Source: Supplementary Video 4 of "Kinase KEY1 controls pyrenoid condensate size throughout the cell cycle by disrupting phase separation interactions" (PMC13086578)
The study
The authors work on the pyrenoid of Chlamydomonas reinhardtii, a biomolecular condensate inside the chloroplast, built mainly from the CO2-fixing enzyme Rubisco and its disordered linker protein EPYC1. They use genetics, live imaging, biochemistry and modelling to ask how the size and number of these condensates are regulated, including around cell division.

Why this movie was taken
It is part of the description of normal, wild-type cells, with both main pyrenoid proteins tagged in the same cell. One living cell is followed through division by confocal time-lapse; each frame is a maximum projection of a z-stack. Three grey panels show the same field: left, chlorophyll autofluorescence (the chloroplast); middle, RBCS1-mCherry (Rubisco small subunit); right, EPYC1-Venus. The printed clock runs from -60 to 150 min, with 0 min set at the first cell division; 85 frames, so about 2.5 min apart if evenly spaced. Scale bar 5 µm.

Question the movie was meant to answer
How are Rubisco and EPYC1 distributed in the chloroplast before, during and after division, and how do their distributions compare with each other?

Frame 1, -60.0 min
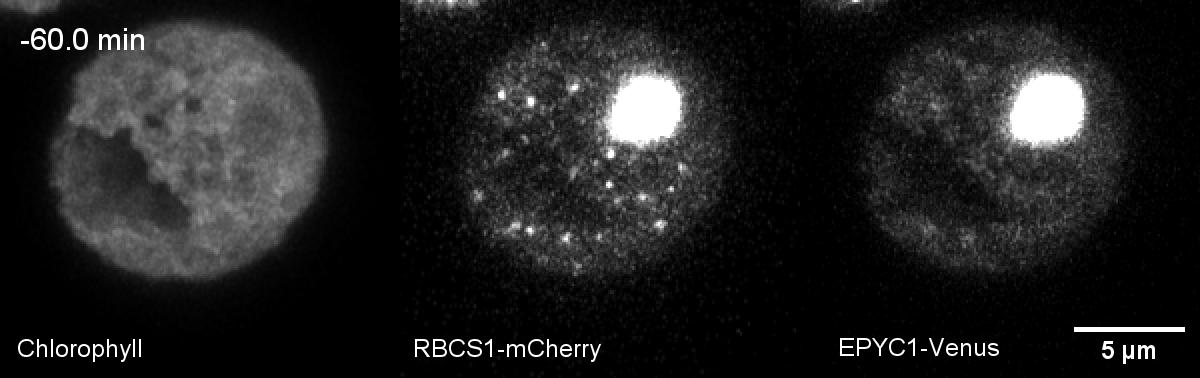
The cell is still undivided, about 12 µm across, and keeps nearly all of its visible Rubisco and EPYC1 in one pyrenoid roughly 3 µm wide. Chlorophyll marks the single cup-shaped chloroplast; the dark gap in it is probably the chlorophyll-free interior of the cup, where nucleus and cytosol lie.

From other work, multivalent EPYC1 binds Rubisco's small subunits and links the holoenzymes into a liquid-like condensate. Thylakoid-derived tubules deliver CO2 into it, so Rubisco fixes carbon rather than wasting turnover on oxygen. Before division this matrix must be shared between daughters, by fission or by partly dissolving into the stroma and condensing again (PMC10473226).

Both proteins fill the same rounded body, with only faint stromal signal around it, so the matrix is condensed and shows no sign of dispersal an hour before division. The display is saturated there, so it cannot reveal internal structure or the true dense-to-dilute ratio.

The two channels differ outside it: RBCS1-mCherry also forms about twenty small puncta across the chloroplast, whereas EPYC1-Venus is mostly diffuse, with only faint enrichment at about half of those sites. The puncta could be EPYC1-poor Rubisco assemblies, sites of small-subunit import or assembly, mCherry aggregates, or autofluorescence that leaks weakly into the Venus channel; this frame cannot decide.

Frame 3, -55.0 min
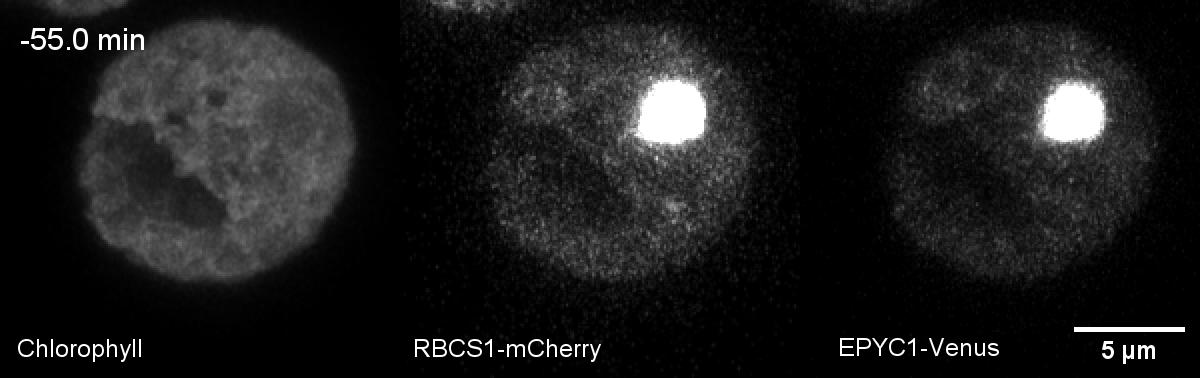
The pyrenoid stays a single condensed body holding both Rubisco and EPYC1, but its matrix has probably begun to shrink. The EPYC1-Venus body narrows from about 3.5 to 2.9 µm, and RBCS1-mCherry from about 3.4 to 3.2 µm, the latter only after -57.5 min. Stromal EPYC1 falls by nearly a fifth by -57.5 min and then holds level, so bleaching by the first exposure may explain part of the early narrowing. It does not easily explain the next step, in which the EPYC1 body loses almost another fifth of its area while the stroma stays steady and the Rubisco body shrinks too. Stromal RBCS1 rises by about 5% in that step, as release would produce, but noise outside the cell is uneven, so this is weak evidence.

The RBCS1 puncta had almost all gone by -57.5 min and did not return, leaving diffuse RBCS1 that now resembles EPYC1. Near-synchronous loss across the chloroplast fits rapidly bleached autofluorescence better than Rubisco assemblies or import sites, though fast dissolution cannot be excluded. Chloroplast shape is unchanged, with no division furrow yet.

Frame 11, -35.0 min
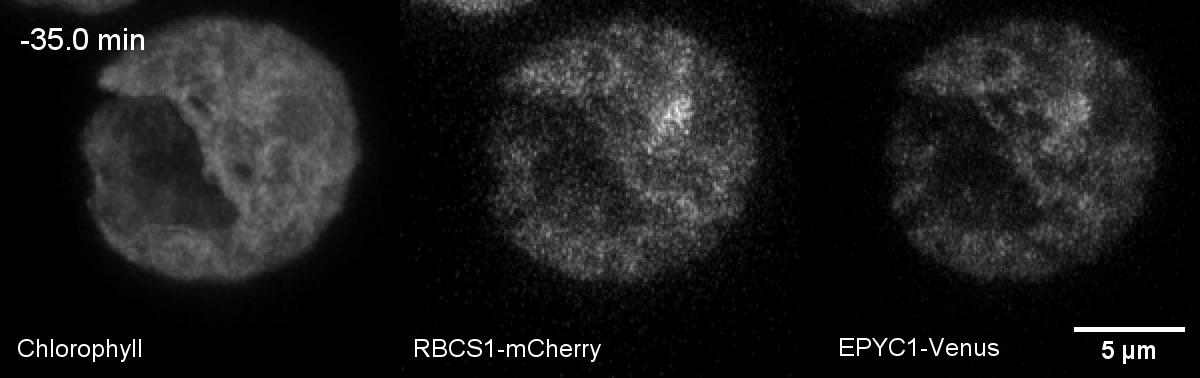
The pyrenoid matrix is dissolving, and it releases Rubisco and EPYC1 together into the stroma before any furrow appears. Both bodies shrink steadily, frame by frame: the EPYC1 body goes from about 2.9 µm across to an elongated remnant about 2 by 1 µm at -37.5 min, then by -35 min to a weak patch barely above its surroundings. Meanwhile both stromal signals rise, EPYC1 by about a third and RBCS1 by somewhat less, which bleaching or degradation alone would not produce. The rise is modest, as expected when a small dense body empties into a much larger stroma.

The late collapse looks abrupt partly because the saturated display hid earlier core dilution. Joint loss suggests weakened EPYC1–Rubisco binding. Phosphorylation of EPYC1 is a plausible trigger: from other work, the pyrenoid kinase KEY1 phosphorylates it, and very high phosphorylation dissolves the condensate (PMC13419457). Nothing in this movie reports it. Dispersal would let both daughters inherit matrix without splitting the pyrenoid itself.

The chlorophyll-free gap also widens and its edge straightens, perhaps through chloroplast remodelling for division or cell rotation.

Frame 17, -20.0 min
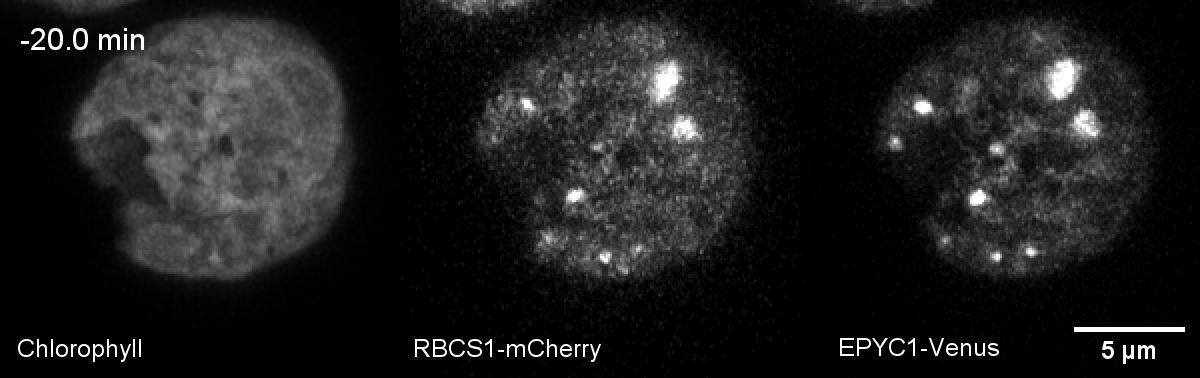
The matrix is condensing again, now at many places at once and while the cell is still undivided. Rubisco and EPYC1 stay almost fully dispersed from about -32.5 to -27.5 min. At -25 min both gather in a patch near the old pyrenoid site, and by -22.5 min puncta appear across the chloroplast. At -20 min EPYC1 forms about nine, and the brighter ones contain RBCS1 too; the weaker EPYC1 spots have faint or no clear RBCS1 match, perhaps only because mCherry is noisier.

The stroma between puncta dims, EPYC1 most clearly, as expected if they draw on the dispersed pool. Such rapid, scattered onset suggests EPYC1–Rubisco binding has strengthened again, making the stroma supersaturated; reversal of a modification such as phosphorylation is a guess. The two largest bodies lie near the old site, probably seeded by residual matrix or tubules.

The chlorophyll-free gap narrows and opens at the cell edge, so the chloroplast is reshaping or the cell rotating; no clear furrow crosses it yet.

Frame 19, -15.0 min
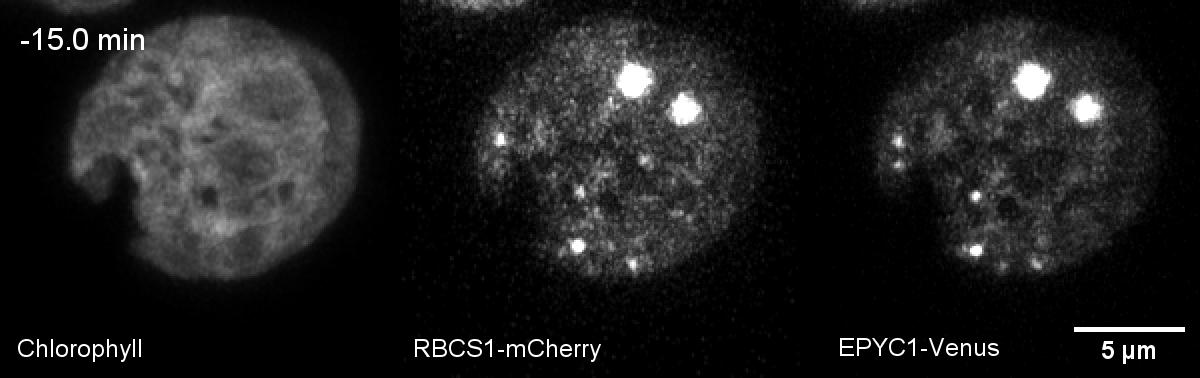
The condensing matrix is concentrating into two dominant bodies while several smaller condensates lose ground. The two large bodies, ragged and uneven at -20 min, round up to about 1.7 and 1.4 µm and brighten for both Rubisco and EPYC1, mostly by -17.5 min. The larger one gains little outline, as if a loose patch were filling in and relaxing under surface tension; the smaller grows by a third to a half in area, so it is also taking in new matrix.

Some small puncta shrink, including the bright one near the chloroplast gap, while others persist or brighten. This is consistent with ripening, in which small droplets lose molecules through the stroma to larger ones, but movement in depth could also dim them. The two large bodies stay separate, and no fusion is visible. Most clear puncta still contain both proteins, so the partners are recondensing together.

The puncta and gap shift around the cell in the same direction, favouring rotation for part of the gap's change. From -17.5 min a dimmer crescent of chloroplast appears behind a sharp edge. It may be the first partition seen obliquely, or merely a deeper lobe turned into view, so whether each large body is destined for a different daughter remains open.

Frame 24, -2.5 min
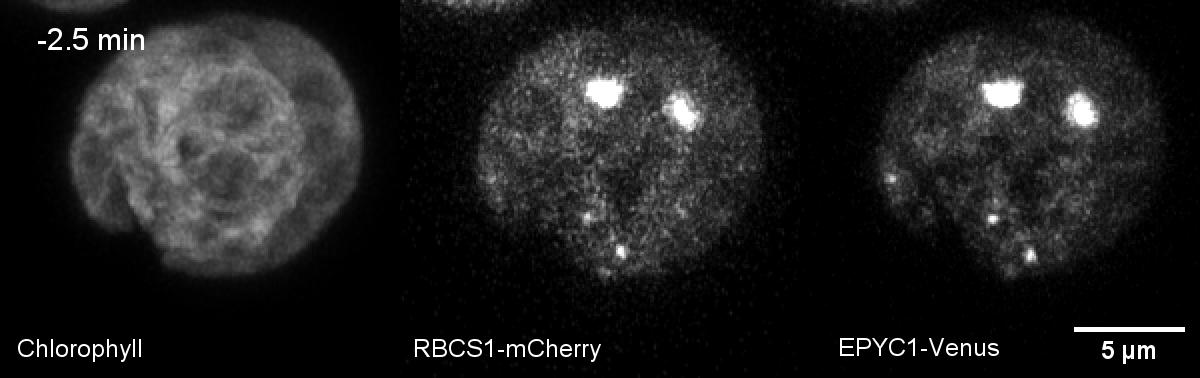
The two main pyrenoid condensates are moving apart rather than fusing, while the smaller ones become fewer. Their centres separate from about 2.7 to 3.6 µm, with Rubisco and EPYC1 moving together. This could reflect chloroplast remodelling that carries the condensates toward different daughters, but rotation in the projection could contribute.

The saturated area of both bodies peaks near -10 min, after the smaller has grown by about a quarter, and then drops by more than a quarter by -2.5 min in both proteins. Stromal EPYC1 edges up only slightly meanwhile, so this could be the earliest release of matrix, or bleaching and depth change; a slow loss cannot be separated from them here.

The smaller body elongates from about -7.5 min; the larger stays nearly round until it suddenly looks flattened at -2.5 min. A soft matrix could be deformed by surrounding thylakoids or tubules, though that single-frame flattening could be motion during scanning. Weak puncta near the chloroplast gap fade, while two in the lower chloroplast persist, still containing both proteins; bleaching or depth changes could contribute to the loss.

The chloroplast gap narrows to a slit, and the crescent widens into a dimmer lobe behind a sharply edged front one. This looks like partition in a plane tilted toward the viewer, but projection prevents assigning the two bodies to its two sides.

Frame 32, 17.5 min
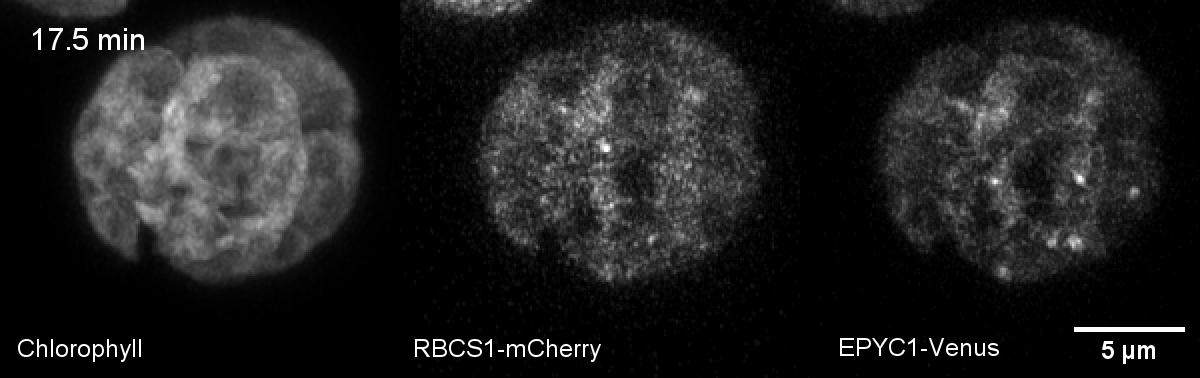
The matrix has gone through a second round of dissolving and has just begun to recondense. Both large bodies are still saturated at 0 min, the clock's first division, but they shrink at 2.5 min; by 5 min the larger is a small remnant, the smaller is nearly gone and the clear small puncta have vanished. Rubisco and EPYC1 leave together as their stromal signals rise modestly, again favouring release over bleaching. A weak RBCS1 remnant briefly outlasts EPYC1 at 7.5 min, then both stay dispersed until 15 min.

At 17.5 min about a dozen EPYC1 puncta appear abruptly. RBCS1 is fainter but enriched at most of them, so the two proteins again assemble together; the brightest RBCS1 spot, near the centre, has no EPYC1 partner.

A notch at the cell edge appears at 12.5 min, while both proteins are dispersed, and deepens as lobe boundaries sharpen, so the chloroplast is probably being partitioned again. Near-complete dispersal about 40 min after the first one fits successive divisions inside the mother wall: in other Chlamydomonas cells, spindles of successive divisions form 37 ± 3 and 41 ± 5 min apart (PMC9448001). A division-linked change in EPYC1–Rubisco binding is the likely cause, though not shown. The two bodies were transient rather than pyrenoids handed intact to daughters.

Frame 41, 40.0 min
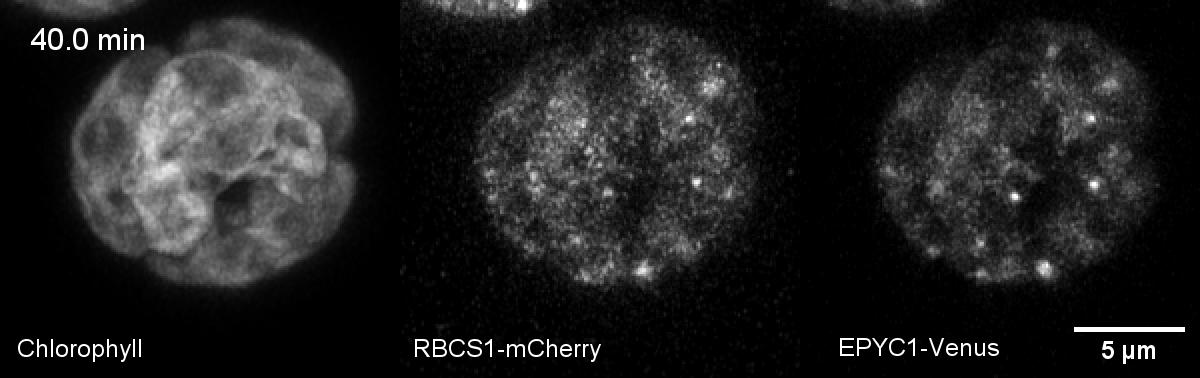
Rubisco and EPYC1 recondense together, but as many small condensates scattered through the dividing chloroplasts, not as two dominant bodies. By 25 min a dozen or more bright puncta have formed, most containing both proteins. A central RBCS1 spot, bright from 25 to 35 min, still lacks an EPYC1 partner.

Recondensation is only partial: stromal EPYC1 falls by about a tenth from its peak at 10 min, so much of both proteins stays diffuse. After about 30 min many puncta weaken and fewer stand out, while a few stay bright for both proteins, notably one near the lower edge. By 40 min condensation may already be reversing, because no large bodies grow at the expense of those that fade; bleaching or depth changes could also contribute. No fusion is evident.

The edge notch is already a deep cleft by 22.5 min, chloroplast lobes separate along sharper boundaries, and from about 30 min a dark gap opens beside a rounding lobe. This supports continuing partition, probably of the second round. Smaller, separated stromal compartments would stop matrix pooling into one large pyrenoid, though that link is inference.

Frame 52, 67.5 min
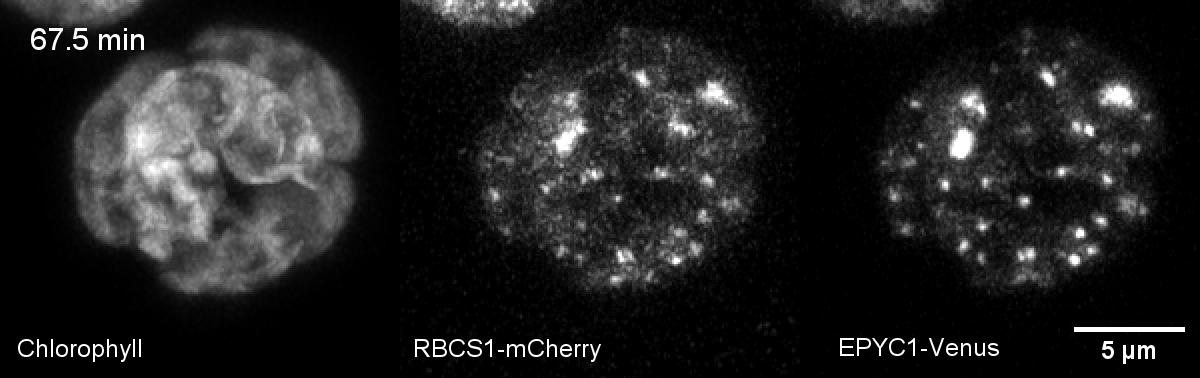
The matrix completes a third cycle of dissolving and recondensing. By 45 min most condensates have gone, and at 50–57.5 min EPYC1 is almost wholly diffuse, as is most Rubisco. Near-full dispersal is thus reached around -32.5, 7.5 and 50 min, about 40 min apart, which matches the pace of successive divisions in other Chlamydomonas cells (PMC9448001). This points to a cell-cycle-linked switch in EPYC1–Rubisco binding, though its trigger remains unseen.

EPYC1 first gathers in a weak patch at 62.5 min. By 67.5 min some thirty condensates have formed, most containing both proteins, while the stroma between them dims as its pool is drawn down. Three or so are already larger, about 1–1.5 µm, and may become main daughter pyrenoids.

A central RBCS1 spot, brightest at 50–55 min and traceable more faintly afterwards, again lacks EPYC1. It is the only site where this happens repeatedly and it has lasted through the dispersal, so it is probably not ordinary matrix; an mCherry aggregate, a separate Rubisco assembly or autofluorescence is possible. Chloroplast lobes fold and the cleft widens, consistent with further partition.

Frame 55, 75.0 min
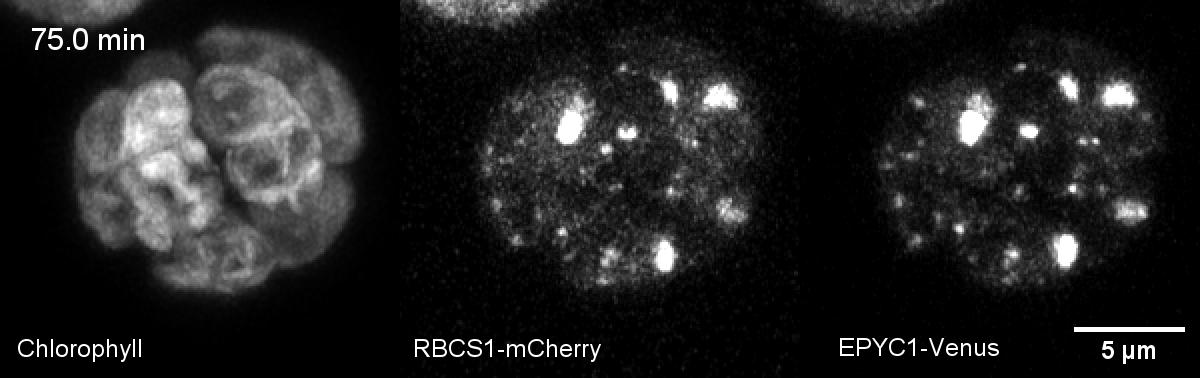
The recondensing matrix is coarsening, with many small condensates giving way to six or seven prominent bodies that contain both Rubisco and EPYC1. Near the lower edge, a cluster of puncta draws together around one growing condensate; a small neighbour touches it at 72.5 min and by 75 min a single body about 1.6 µm long remains. This is the movie's best evidence so far for liquid-like fusion, though overlap in projection is possible. Isolated puncta also fade while the central body grows from a weak patch, as ripening through the stroma would produce. The upper pair comes into contact but stays unequal in brightness, so these two may lie in separate chloroplasts.

The chloroplast lobes become rounder and a cleft deepens between them. Three cycles could yield eight daughters, so each enclosed stroma is probably coarsening toward its own pyrenoid, although lobes and bodies cannot be paired securely here. A small central RBCS1 spot still lacks EPYC1 beside the new body, again suggesting something other than ordinary matrix.

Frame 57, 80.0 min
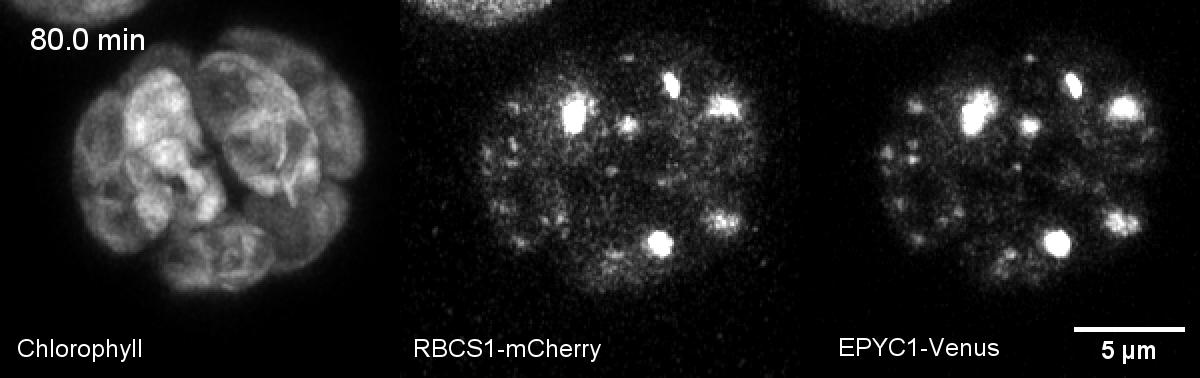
The matrix is still coarsening, but now mostly by rounding and by loss of small condensates. The lower body, about 1.6 by 1.2 µm at 75 min, is nearly round and 1.3 µm across by 77.5 min without losing much area. This is how a liquid relaxes under surface tension, and it strengthens the case that the lower body had just fused, though turning in the projection could contribute. The upper-right body keeps its size and elongated shape, while the lower-right and central ones enlarge by about a fifth.

Several small EPYC1 puncta between the large bodies fade, probably feeding them through a shared stroma where they lie in the same chloroplast. Along the left side several puncta persist without a dominant body, so coarsening lags there, as separate stromal compartments would allow. The uppermost body stays rod-like and the lower-right one lumpy, perhaps held by thylakoids or not yet merged.

In the unequal upper pair, the dimmer partner brightens in EPYC1, less clearly in RBCS1; fusion remains unproven. The EPYC1-free RBCS1 spot is not clear at 77.5–80 min; it may have dispersed or moved behind brighter bodies. Chloroplast lobes shift only slightly.

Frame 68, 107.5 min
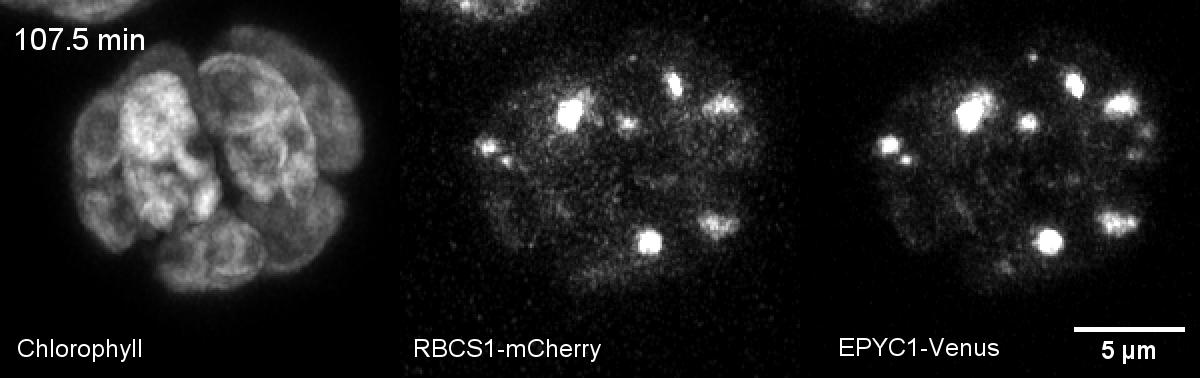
The matrix holds together through this interval and coarsens slowly. A fourth dissolution would be due near 80–90 min if the roughly 40-min rhythm had continued, but none occurs. The cell has probably left its rapid division cycles, so EPYC1–Rubisco binding stays in the condensing state. Little change in chloroplast lobes and clefts agrees with partition being largely finished.

Coarsening catches up on the left side, where scattered puncta give way to two similar bright condensates by 85 min. They then diverge: one more than doubles its EPYC1 area by 107.5 min while its neighbour, still separate, shrinks, and most lower-left puncta fade by about 102.5 min. Growth of one droplet as the next one fades without contact is the movie's clearest sign of ripening through a shared stroma, and bleaching cannot produce the gain.

About seven main bodies now contain both proteins and barely move. The lower one stays compact, while the lower-right one remains lumpy and the upper pair unequal, so some bodies are not relaxing like free droplets. From 82.5 min a small RBCS1 spot without EPYC1 is present beside the largest body in almost every frame, so it is not rapidly bleached. The lower-left lobe shows only diffuse signal, so one pyrenoid per daughter is not established.

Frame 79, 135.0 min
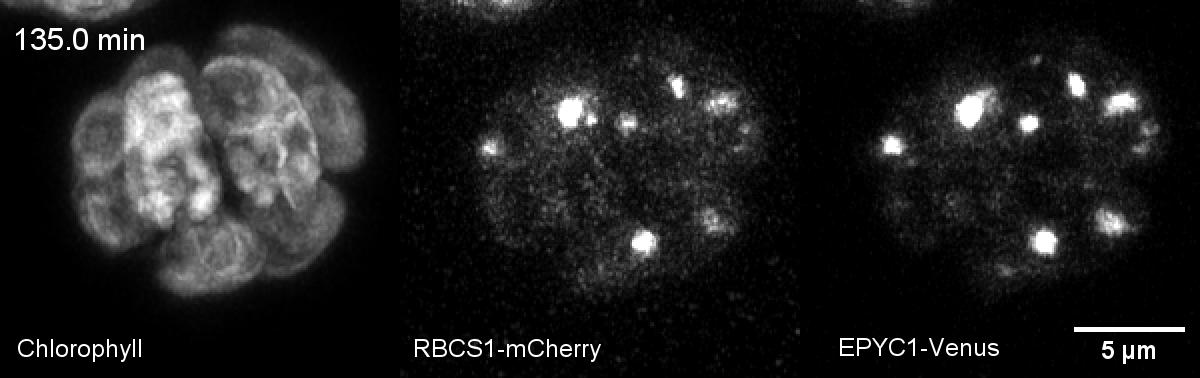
The matrix has settled into a nearly stationary state: the seven main bodies persist, all containing Rubisco and EPYC1, and none dissolves. A second expected dissolution, near 120–130 min, has now also been missed, strengthening the case that the rapid division cycles have ended.

Coarsening continues only weakly. The small neighbour of the left body fades in both proteins by about 125 min without visibly merging, while the left body gains EPYC1 by roughly a tenth to a fifth as the other main bodies hold level or dim. That opposite change supports ripening between the two. Two faint EPYC1 condensates at the right margin survive throughout, so ripening is slow there or they occupy another stroma. The lower-right body shortens slightly but stays uneven, perhaps because thylakoids or tubules constrain it.

RBCS1 dims more than EPYC1 in several weaker bodies, probably from mCherry bleaching; without a stromal rise, Rubisco release is unlikely. The small RBCS1 spot beside the largest body still lacks an EPYC1 counterpart and remains unexplained.

Chloroplast lobes keep their boundaries. The chlorophyll-poor gap between the two arms of the left one persists and changes shape slightly, so remodelling after partition is slow.

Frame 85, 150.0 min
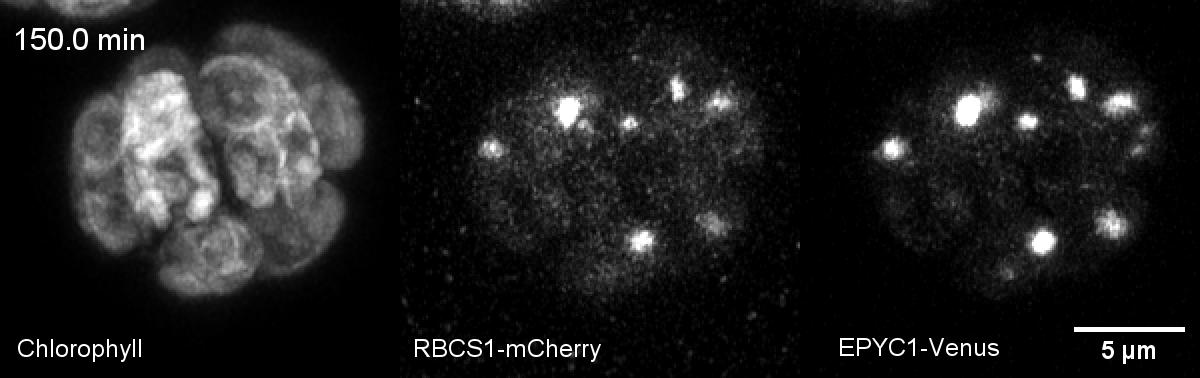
The pyrenoid matrix stays condensed and nearly stationary: the seven main bodies keep their places and still contain both Rubisco and EPYC1, with no fusion, new condensation or dissolution. The faint EPYC1 condensates at the right margin also persist. RBCS1 weakens in the lower and lower-right bodies while EPYC1 holds better and the stroma does not brighten, so mCherry bleaching remains likelier than Rubisco leaving. The RBCS1 spot beside the largest body remains free of EPYC1.

The chloroplasts also change little. The left one keeps its chlorophyll-poor gap between two arms, and smaller pockets in its right neighbour shift slightly. These gaps do not coincide with main condensates, so they are probably cytosolic spaces of daughter chloroplasts that have a cup shape, though projection prevents a firm reading.

Across the movie, Rubisco and EPYC1 largely dispersed and recondensed together three times, then stayed condensed. Roughly eight chloroplast lobes can be made out, as three divisions would give, but they cannot be counted securely; daughter number and one pyrenoid per daughter remain unproven.

